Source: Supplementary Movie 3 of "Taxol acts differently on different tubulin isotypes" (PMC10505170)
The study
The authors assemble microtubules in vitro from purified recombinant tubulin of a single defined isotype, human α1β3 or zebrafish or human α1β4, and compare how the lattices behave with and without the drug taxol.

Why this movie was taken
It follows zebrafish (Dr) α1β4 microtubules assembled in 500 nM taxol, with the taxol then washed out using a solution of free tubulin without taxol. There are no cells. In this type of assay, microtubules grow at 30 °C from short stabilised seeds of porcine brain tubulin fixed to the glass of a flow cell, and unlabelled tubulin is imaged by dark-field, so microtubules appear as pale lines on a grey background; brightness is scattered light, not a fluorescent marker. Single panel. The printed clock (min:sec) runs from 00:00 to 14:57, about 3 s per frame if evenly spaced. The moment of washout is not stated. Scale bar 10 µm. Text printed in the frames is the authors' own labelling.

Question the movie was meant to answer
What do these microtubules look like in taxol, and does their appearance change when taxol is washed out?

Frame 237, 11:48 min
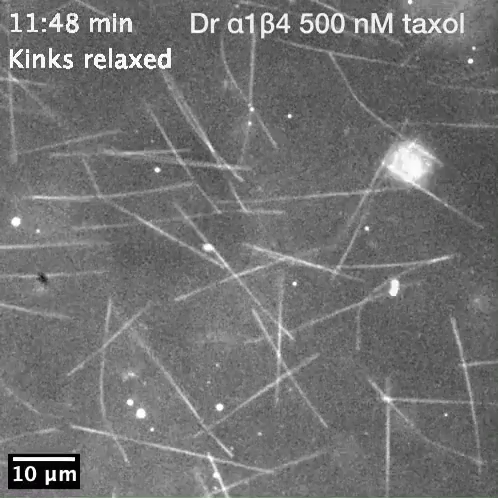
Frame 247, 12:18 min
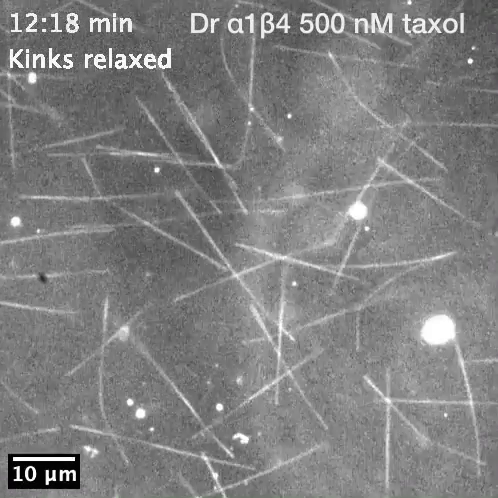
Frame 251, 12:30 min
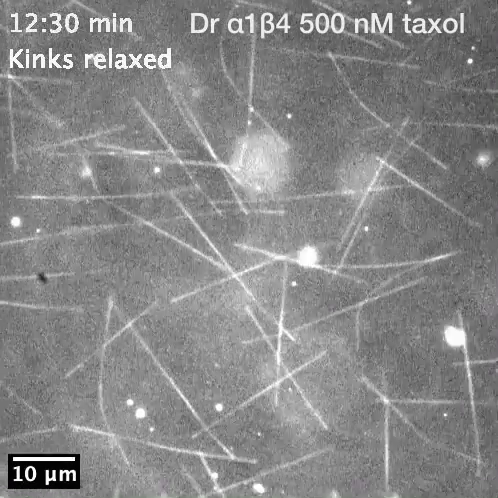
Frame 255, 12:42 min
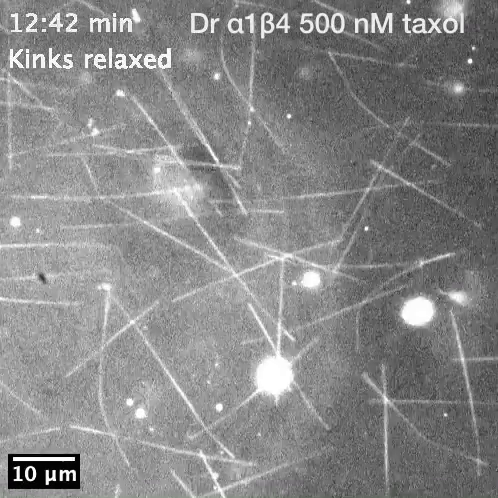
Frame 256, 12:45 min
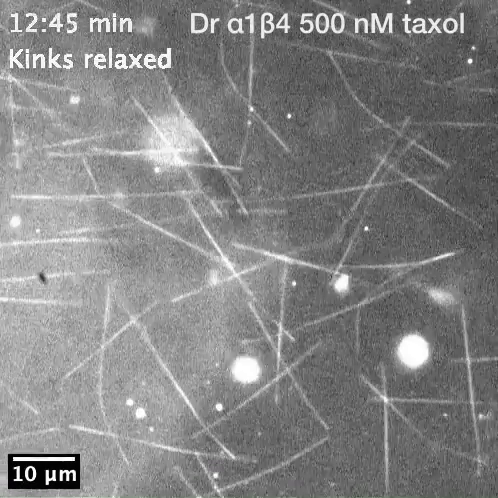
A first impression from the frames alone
Flow leaves lasting curvature in polymers that had been straight in taxol. Seen: an upper-right polymer (about 25°) and a lower-left one (about 33°) were nearly straight before 09:33, folded in the flow, and then kept smooth curves for more than four minutes while most neighbours recoiled in seconds. Inference: bending while taxol is leaving and lattice is being exchanged might set a shape plastically. Surface tethers and crossing neighbours are simpler explanations. It runs opposite to the headline effect, because washout created lasting bends as well as removing them.

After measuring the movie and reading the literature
Flow-bent microtubules probably stayed curved by sticking
After the rinse two named microtubules stayed bent for over four minutes; one had plainly stopped jiggling where it was bent and the other jiggled less than its neighbours, which suggests that contacts held them in mid-recoil, although nobody saw one released to prove it.

No polymer was released and no flow without taxol removal was filmed, so the deciding tests are missing. What follows is an argument from motion, timing and shape.

The curves are real in both named polymers. They were straight to within 2° in taxol, were folded by the wash, and afterwards held bends of 31-36° (upper right) and 43-50° (lower left) to the end. Their contours barely changed over four minutes.

The offered reading was that the lattice took a permanent set as taxol left. A seed-anchored microtubule with such a set should still wave about its new shape. I compared lateral motion after the wash with nine neighbours at the same distance from the seed. Near 13 µm the upper-right polymer moved 0.06 µm and the lower-left 0.08; all nine neighbours moved more, 0.11-0.40. At 16-18 µm the values were 0.06 and 0.13, against 0.30-0.42 in the four neighbours long enough. The upper-right polymer's newly grown end moves again beyond the still stretch.

Some results weaken this. Six of the nine neighbours also quietened after washout, so a before/after drop alone proves little. Close to the seed every polymer is almost still, and much of the lower-left bend lies there. Its far part moves a little. A further curve at the top moves 0.09-0.12 µm. The case for holding is therefore strong for the upper-right polymer and moderate for the lower-left.

Timing and shape agree with capture during recoil. The upper-right contour reached its final line within 3 s as flow died, the lower-left in about 6-9 s. The final arcs are gentler than the flow hooks, with peak curvature falling from 9 to 4 and from 20 to 4 degrees per µm. None of nine traced neighbours gained a comparable bend; the three whose flow bends I measured (138-178°) returned to 3°, 5° and 20°, the last having had 17-18° before.

Still curves also occur without washout: one in this movie before the wash and one in Movie 2, in constant taxol.

The nature of the contacts is inferred. Glass is likeliest; crossing polymers may help at lower left. A small set hidden under adhesion remains possible.

The paper reports kinks relaxing and, in what I read and in Fig. 3, does not mention these bends. Fixing bent microtubules by flow on a sticky surface is an established method (PMC13159159). These two curves do not show that washout creates bends. Polymers that do not wave should be left out when straightness is scored.

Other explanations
1. Crossing neighbours hold the curve (about 12% overall, mostly for LL). For: LL is crossed near its base and near 17 µm. Against: UR is still along its whole curve, not only at crossings. 2. Plastic set of the lattice as taxol leaves (about 5%). For: curves last over 4 min and follow the flow; neighbours quieten after washout, so the lattice may have stiffened, and quietness alone is weaker proof of contact; LL's bend near the seed and TOP's slight motion leave room for it. Against: 0 of 9 traced neighbours gained a comparable bend; 3 of 3 with harder measured flow bends recovered; lasting shape differs from the flow shape; UR is arrested within 3 s. A set hidden under adhesion cannot be excluded. 3. Plasticity confined to old taxol kinks (about 1%): UR and LL had no visible kink in taxol (under 2°). 4. Drift, splicing or identity swap (about 1%): seed-end positions agree within a few px before, during and after flow.

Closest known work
Nearest: PMC13159159 (opened, keyword passages): alternating flow immobilises biotin-capped microtubules in bent shapes on streptavidin; the same flow-then-fix principle, but deliberate attachment at both ends, no taxol washout, and a readout of tubulin incorporation at bends. What is left as new here is only an unplanned instance during washout. PMC4790857 (opened, passages): in cells, bends form at transient pinning points and relax on release; dynein-driven. PMC6053307 (opened, passages): trapped microtubules soften when bent; hysteresis is discussed for kinked simulations and experimental data called too noisy to judge; no lasting set reported in those passages. Listed but not opened: PMC4379470 (flow-made teardrops), PMC8713758 (drug-induced lattice defects).

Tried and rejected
My first version relied on each polymer's motion before against after. The census of 9 neighbours showed a general quietening after washout (6 of 9), so I replaced it with post-wash comparison at matched arc distance and lowered the probability. Also tried: drift correction; lasting bend equals flow hook (it does not). The 9 neighbours are those I could trace before and after, not all polymers in view; only 3 had flow bends measured, and some (M, N) may not have been folded. RC's mobility is unreliable because of crossings (bins up to 0.8 µm). TOP has no matched pre-wash trace and its seed end is uncertain. Movie 2 'left diag' and 'free ref' are partly mobile and not counted. Movies 4-7 not opened (gliding assays or graphics). Persistence length not fitted.

